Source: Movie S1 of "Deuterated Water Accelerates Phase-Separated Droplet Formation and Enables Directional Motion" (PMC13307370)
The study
The authors work with a synthetic, cell-free system in water. An anionic macrocycle, a cationic aldehyde surfactant and benzylamine (which react to form an imine surfactant) can form phase-separated liquid droplets. They test how heavy water (D2O) versus ordinary water (H2O) affects droplet formation and movement.

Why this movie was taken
Two connected wells were filled with the same component concentrations (3.75, 15 and 15 mM). The left well holds the H2O sample, which does not form droplets, with the hydrophilic dye methylene blue (presumably the blue channel); the right well holds the droplet-forming D2O sample with the hydrophobic dye Nile red (presumably red). Confocal imaging of the connecting tunnel where the fluids meet. Single panel; 100 frames, about 3 s apart by the printed clock, 0 to 4 min 57 s. Scale bar 10 µm (very short, bottom left).

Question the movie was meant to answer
Do stained droplets move in the tunnel when the two fluids meet, and if so, how?

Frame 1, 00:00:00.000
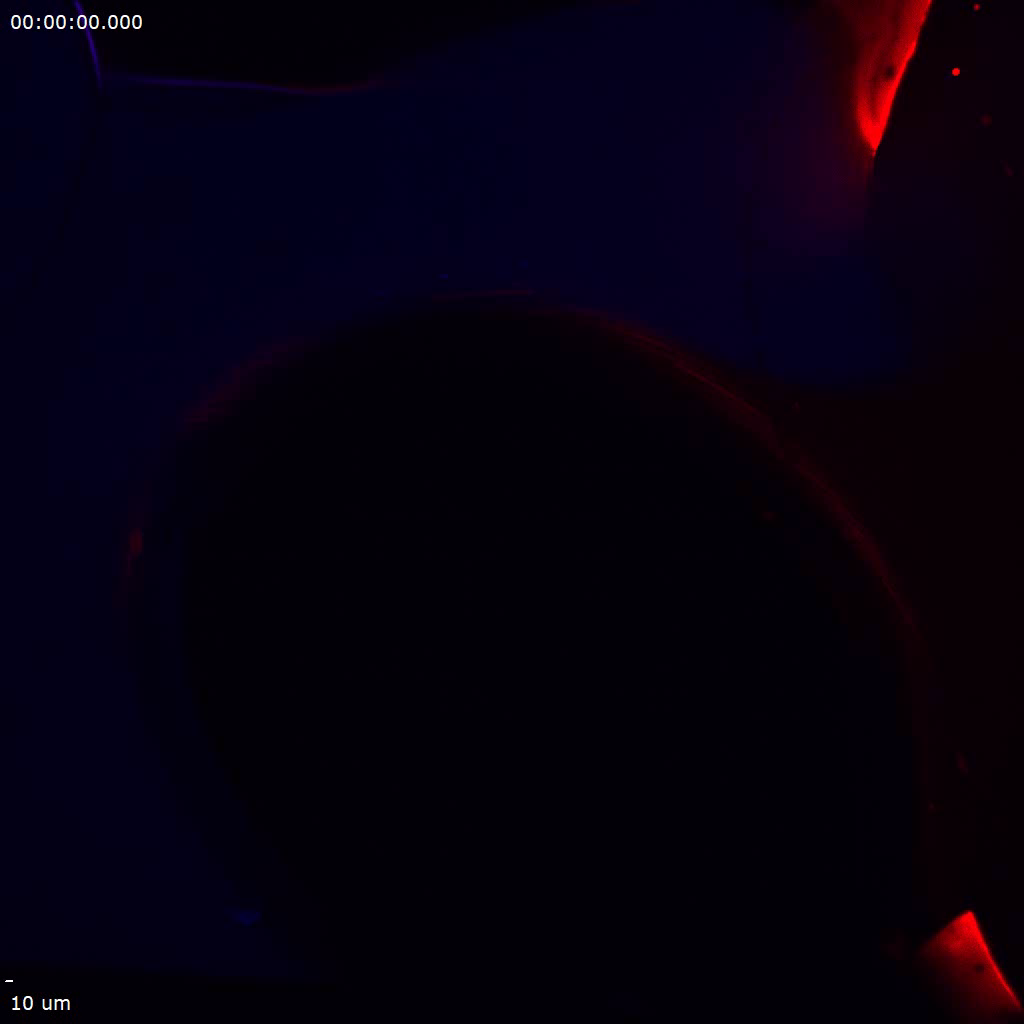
This is a cell-free system in which chemistry drives phase separation. The cationic aldehyde surfactant and benzylamine reversibly condense into an imine surfactant, which, probably through electrostatic and hydrophobic association with the anionic macrocycle, can separate into surfactant-rich liquid droplets. At these concentrations the mixture forms droplets in D2O but not in H2O, so joining the wells sets up a gradient of solvent isotope while nominal composition stays matched. The experiment asks whether droplets move across that gradient; flow from filling, or from D2O being about 10% denser, could also carry them.

The fluids have already met. Methylene blue-stained H2O solution fills the tunnel's left and upper passage and bulges into the D2O side, ending at a soft curved front that suggests early mixing. Beyond it, Nile red gives a weak background and marks a few compact spots, the clearest roughly 10 µm across, probably droplets. Much stronger Nile red at the two wall corners probably reflects droplet phase wetting, or dye taken up by, the wall material. The large rounded body excluding both dyes may be a trapped air bubble or part of the chamber; its faint Nile red rim suggests adsorbed surfactant or a thin droplet-phase film. One frame cannot show droplet motion.

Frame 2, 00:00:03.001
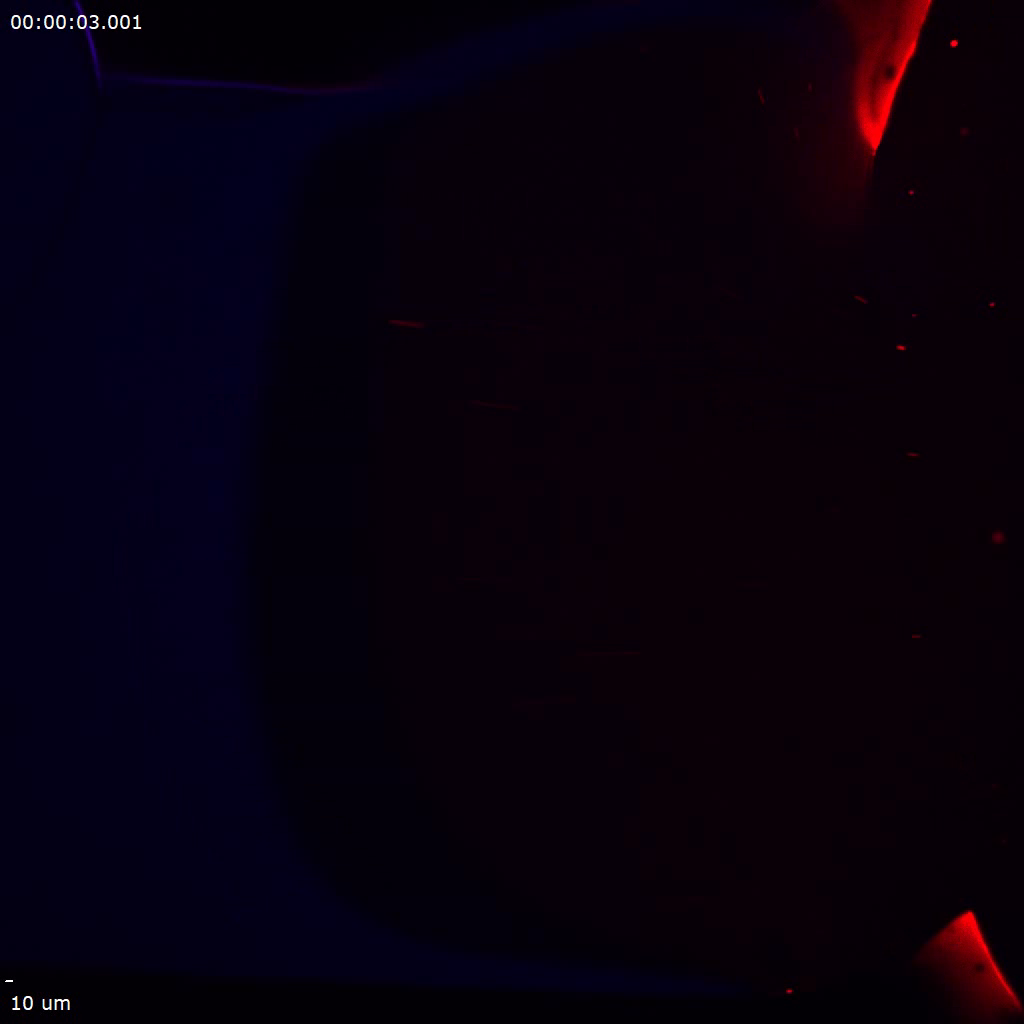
Bulk flow has carried D2O-side fluid into the tunnel and displaced the H2O solution toward its own well. Nile red background now fills most of the tunnel, while methylene blue has withdrawn behind a curved front and persists in thin layers along both side walls, as expected where wall drag slows flow. The shift spans hundreds of micrometres in 3 s, too far for dye diffusion. The large dye-free body has vanished, so it was not a fixed chamber part; it was probably an air pocket whose collapse or displacement let the fluids rush together. D2O's greater density may also drive the intrusion.

Small Nile red-stained bodies, probably droplets, appear in the tunnel as streaks mostly along its axis, consistent with rapid movement during scanning, while several nearer the D2O well stay compact and so probably move more slowly. This looks like passive transport, not yet self-propulsion. The band dark in both dyes may be mixed fluid where droplets dissolve, or leftover air.

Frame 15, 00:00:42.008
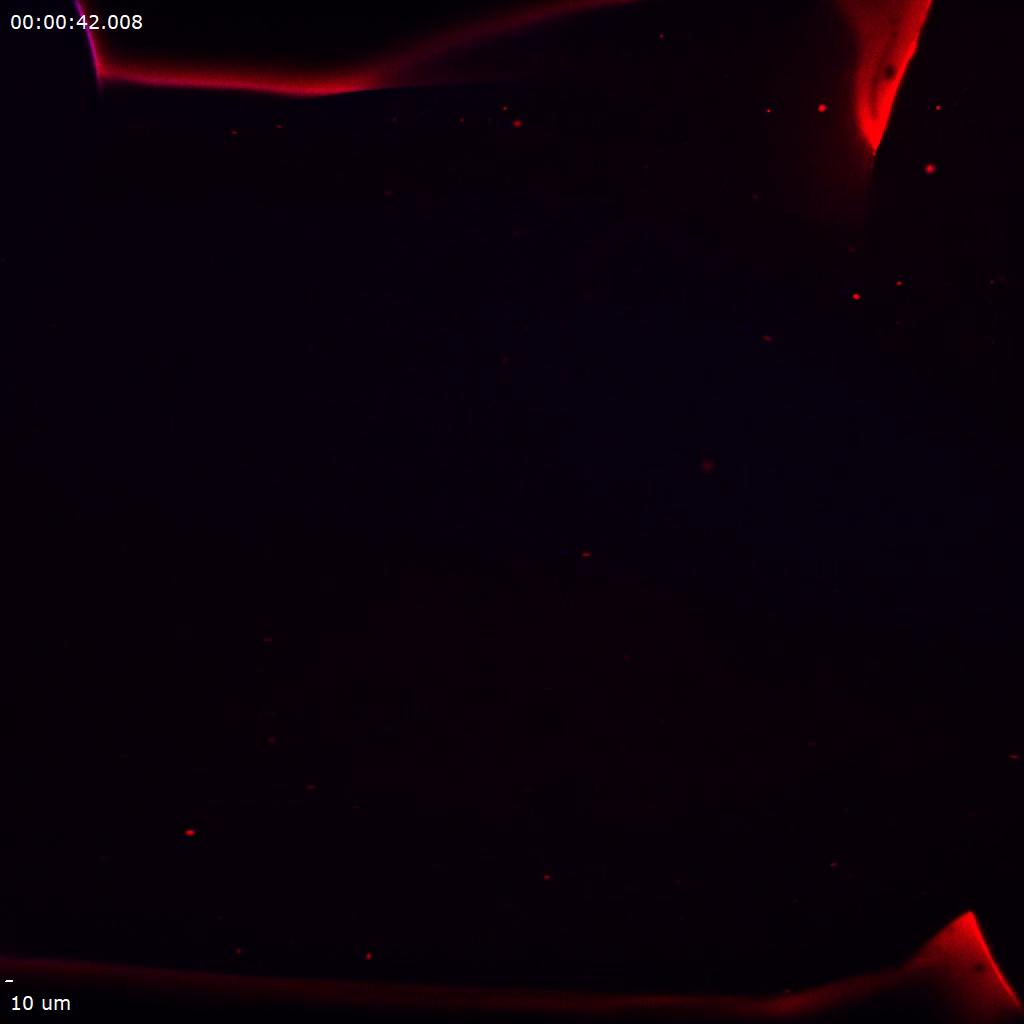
The tunnel has passed from a rapid invasion to a slower, partly mixed exchange. By 9 s the methylene blue front and the dark band ahead of it had been swept out toward the H2O well, leaving D2O-side fluid across the tunnel. Nile red-stained droplets now appear as dots or very short dashes instead of long streaks, so the carrying flow has slowed. Many can be followed, nearly all heading for the H2O well at speeds set by their lane: about 100-125 µm/s in the lower mid-channel, 25-45 µm/s beside the lower wall and about 11 µm/s high along the upper wall. This sheared pattern looks like carriage by fluid. Some droplets survive as far as the H2O end.

One large, faint mid-tunnel droplet slows from about 16 µm/s to a near standstill at 36-42 s, while a smaller one close by holds 18 µm/s; the two probably lie at different depths.

From about 36 s, faint methylene blue returns, first in the central and D2O-side part and then more widely. Probably H2O solution that entered the D2O well is recirculating, or a lighter layer is mixing down into the focal plane.

Nile red has steadily built up along both side walls, replacing methylene blue there. Its broad glow beyond the fluid edge favours dye uptake by the wall material, perhaps fed by wetting droplet phase.

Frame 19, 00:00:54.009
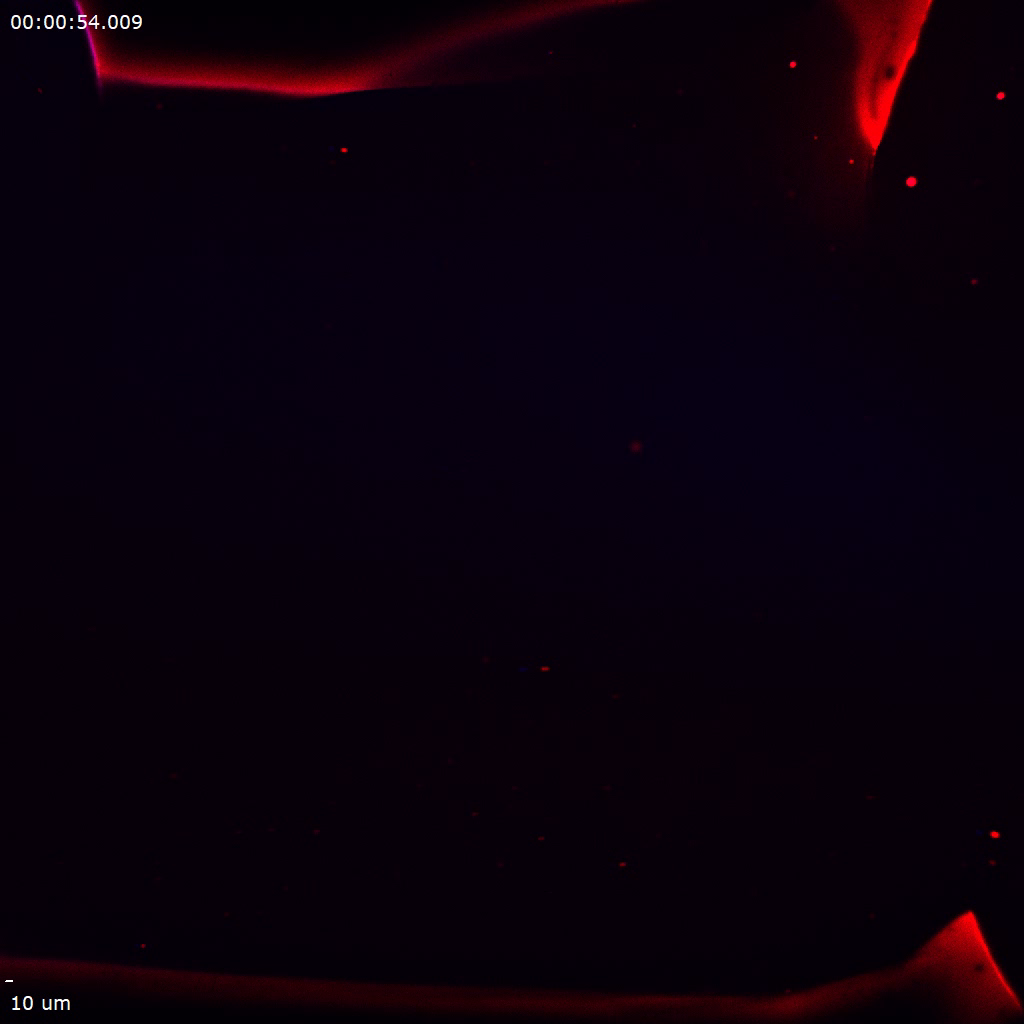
Droplets are still drifting from the D2O side toward the H2O well at speeds that depend on their location, as expected for passive transport in a sheared flow. One in the lower half crosses most of the tunnel in 12 s, slowing from roughly 100 to 75 µm/s. Others beside the lower wall travel near 25 µm/s, at similar speeds to one another. Shared headings and smooth paths favour carriage by fluid, though an added gradient-driven component remains possible.

The large, faint mid-tunnel droplet restarts after its near standstill, gaining speed from about 4 to 10 µm/s; its layer, probably at another depth, seems to have been briefly held back. Near the D2O-side corner, another creeps at about 2 µm/s and grows brighter and sharper, more likely entering focus than growing.

Methylene blue strengthens through the upper and central tunnel, where droplets are sparse. H2O-rich fluid may be dissolving them, or may simply have arrived with few.

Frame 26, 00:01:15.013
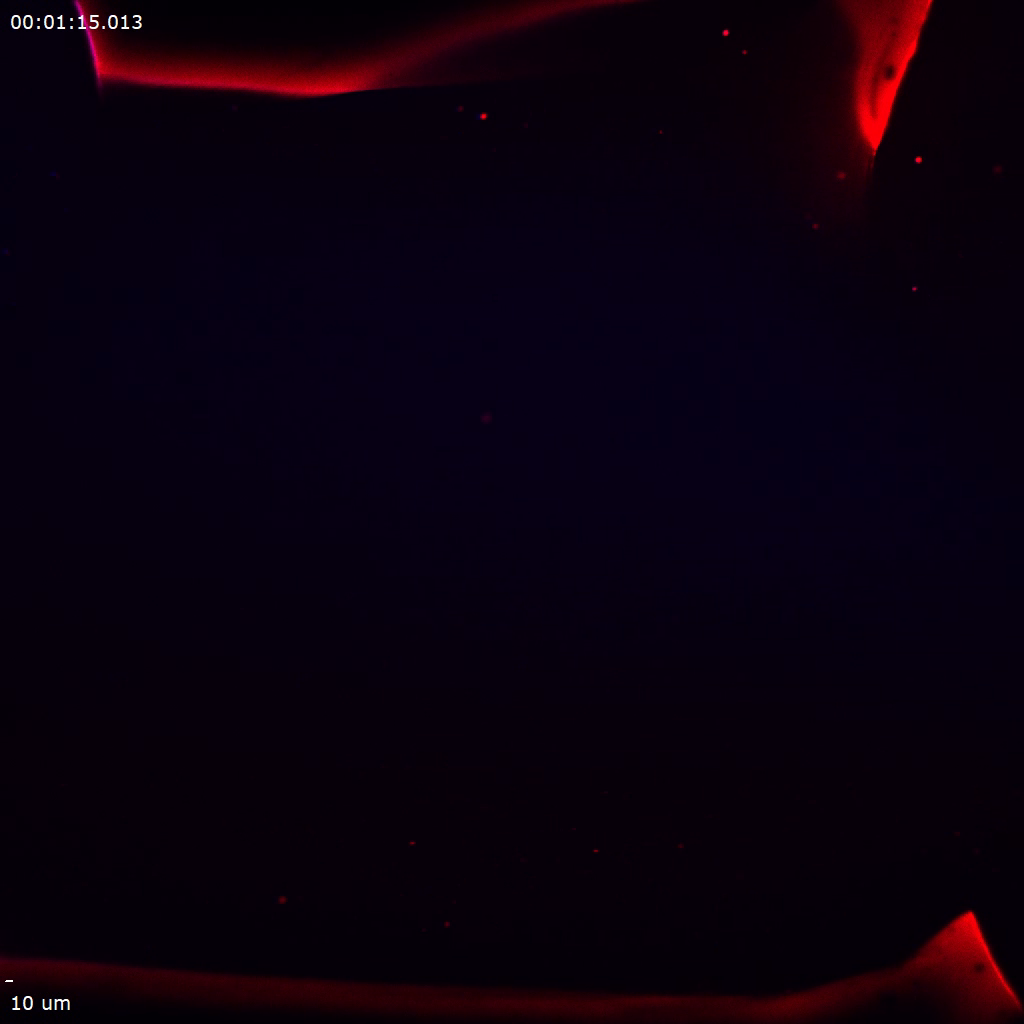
The tunnel still behaves as a slowing exchange flow, carrying Nile red-stained droplets toward the H2O well at speeds set by where they lie. One droplet in the lower half crosses much of the tunnel and slows smoothly from about 60 to 30 µm/s as it nears the lower wall, as expected from wall drag and a weakening flow. The faint mid-tunnel droplet now holds near 9 µm/s, so its earlier speed-up has not continued.

At the upper D2O-side corner, the largest droplet rounds the wall tip and turns along its inner side, while a second accelerates from about 5 to 9 µm/s toward the same constriction. Such curved, converging paths favour streamlines over self-propulsion. The largest droplet dims abruptly after about 69 s; it probably left the focal plane, though dissolution in H2O-enriched fluid is possible.

Methylene blue spreads more evenly through the upper and central tunnel but stays low beside the lower wall, so mixing remains incomplete.

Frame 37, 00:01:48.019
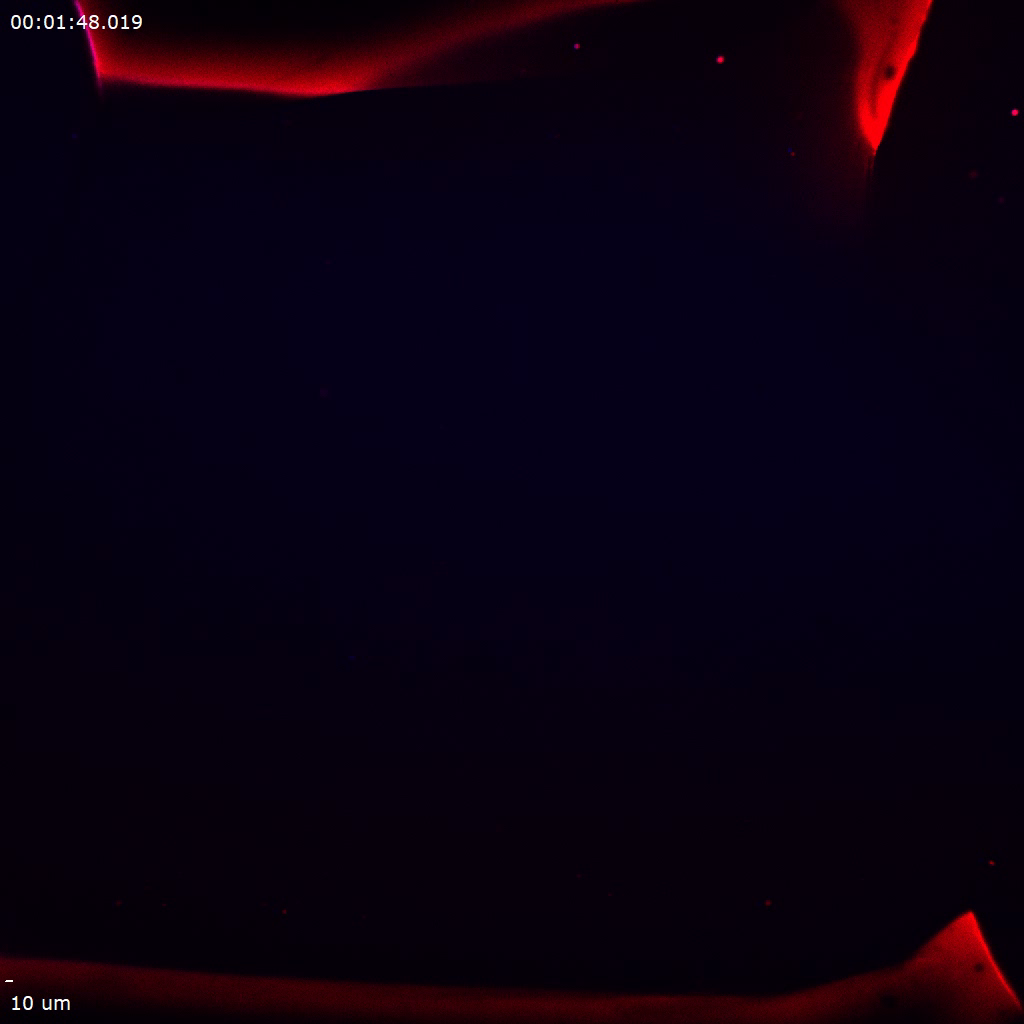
The exchange flow is still fading, and the droplets move with it at speeds set by where they lie. One Nile red-stained droplet in the lower part of the tunnel slows from about 75 to 50 µm/s as it crosses, where an earlier one in nearly the same lane went from about 80 to 60. The faint mid-tunnel droplet drifts at about 7 µm/s, loses most of its Nile red signal and nearly halts at the end, still far from the H2O well.

At the upper D2O-side corner, another bright droplet rounds the wall tip at about 15 µm/s, then slows to about 6 µm/s as it enters the recess. There it trails a droplet moving at nearly the same speed. This is what fluid speeding up through a constriction and spreading beyond it would do. The droplet dims in both dyes just past the tip and then recovers, so movement through focus, rather than dissolution, probably explains such dimming.

Methylene blue now dominates the central background as diffuse Nile red weakens, consistent with continued arrival or mixing of H2O-rich fluid. Near the end a small body showing mainly methylene blue races along mid-channel at about 75-80 µm/s. It may be a droplet that has exchanged its dye, or one formed with methylene blue; no droplet is seen to dissolve.

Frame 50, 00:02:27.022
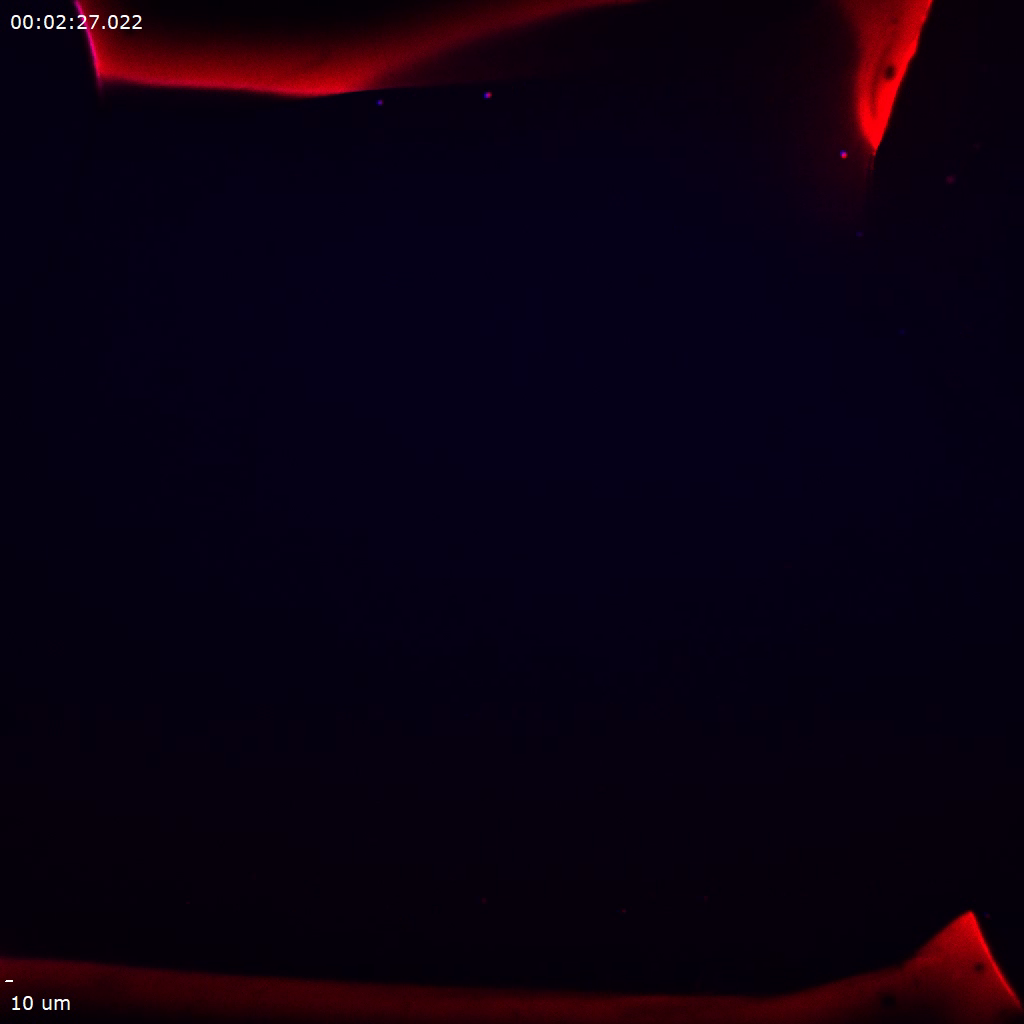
The droplets are still carried along curved paths by the exchange flow, but their dye content now changes. The pair in the upper recess leaves it and skirts the upper wall toward the H2O well; the trailing droplet rises from about 6-7 to 10 µm/s and narrows the gap. Near the D2O-side wall tip, two more droplets accelerate in turn, from roughly 4-7 to 11-13 µm/s. Repeated speeding at the same constriction suggests streamlines squeezing together, although a weak gradient-driven component cannot be excluded.

Methylene blue becomes stronger relative to Nile red in the recess pair: in the leader Nile red falls while methylene blue rises until it dominates. A few faint spots near the D2O side show mainly methylene blue, as does a small droplet in mid-channel that slows from about 70 to 53 µm/s, showing that the central stream is still far faster than the upper wall lane. The droplets are probably taking up this cationic dye, perhaps through the anionic macrocycle, while Nile red leaks out. The methylene blue-only spots could instead be newly formed droplets.

Methylene blue background spreads further down as lower-wall droplets grow fainter and fewer. The faint mid-tunnel droplet fades out by about 2:03 while still inside the tunnel, so it did not leave through the H2O end; defocus or dissolution could explain this.

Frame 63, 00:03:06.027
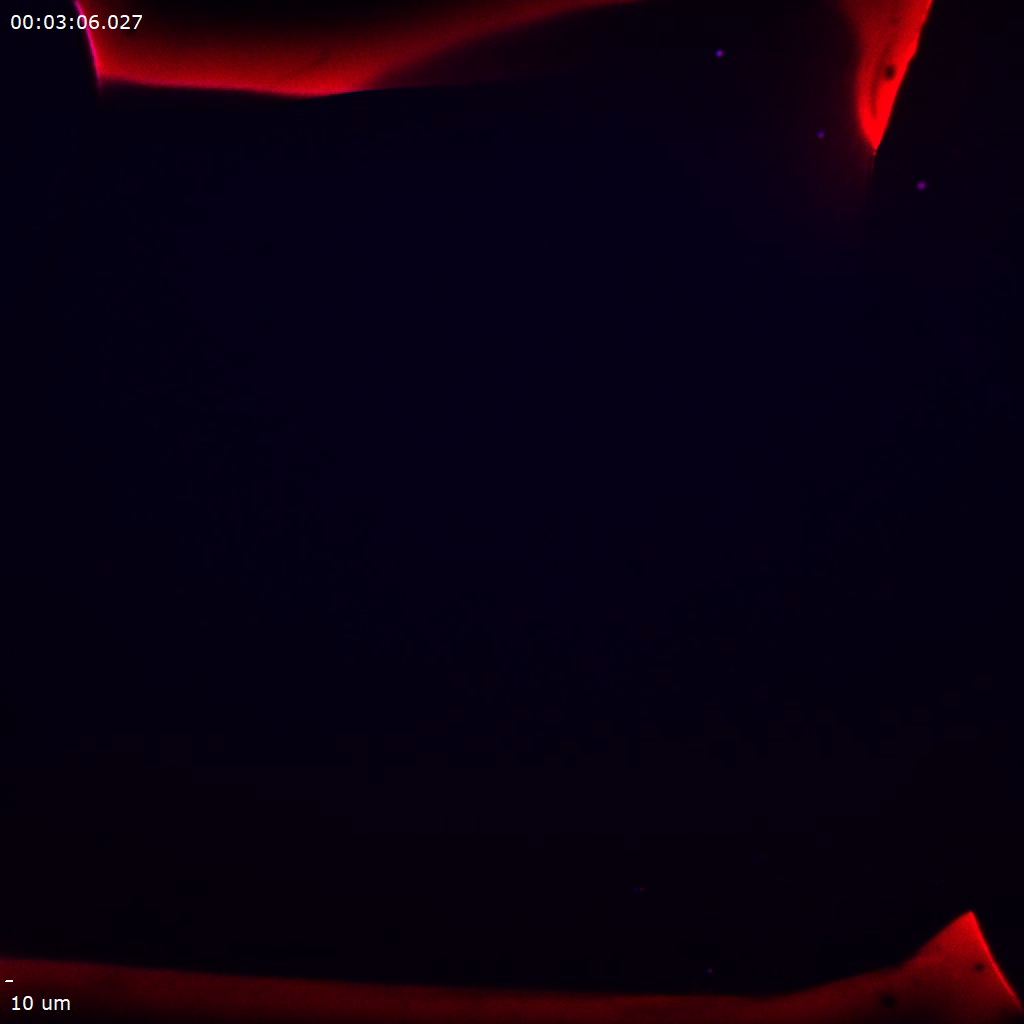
The exchange flow keeps weakening, and the droplets still follow it. One droplet enters the upper recess, slowing from about 8 to 5 µm/s. Another approaches along the D2O side at about 5 µm/s, reaches 11-12 µm/s around the wall tip and then follows much the same route. This third passage supports fluid squeezing through the constriction.

It overtakes a larger droplet nearby that creeps at only about 1 µm/s. Independent propulsion is not needed to explain this contrast, since the slow droplet probably lies in a slower layer at another depth. It also gives the best case yet for dye exchange: mainly Nile red at first, it gains methylene blue steadily while keeping Nile red, as expected if it takes up the cationic dye, although a focus shift that differs between channels could contribute.

The former recess pair disappears by 168 s, still short of the H2O well; they either dissolved or left the focal plane. Few droplets remain near the lower wall, consistent with dwindling supply, dissolution or both.

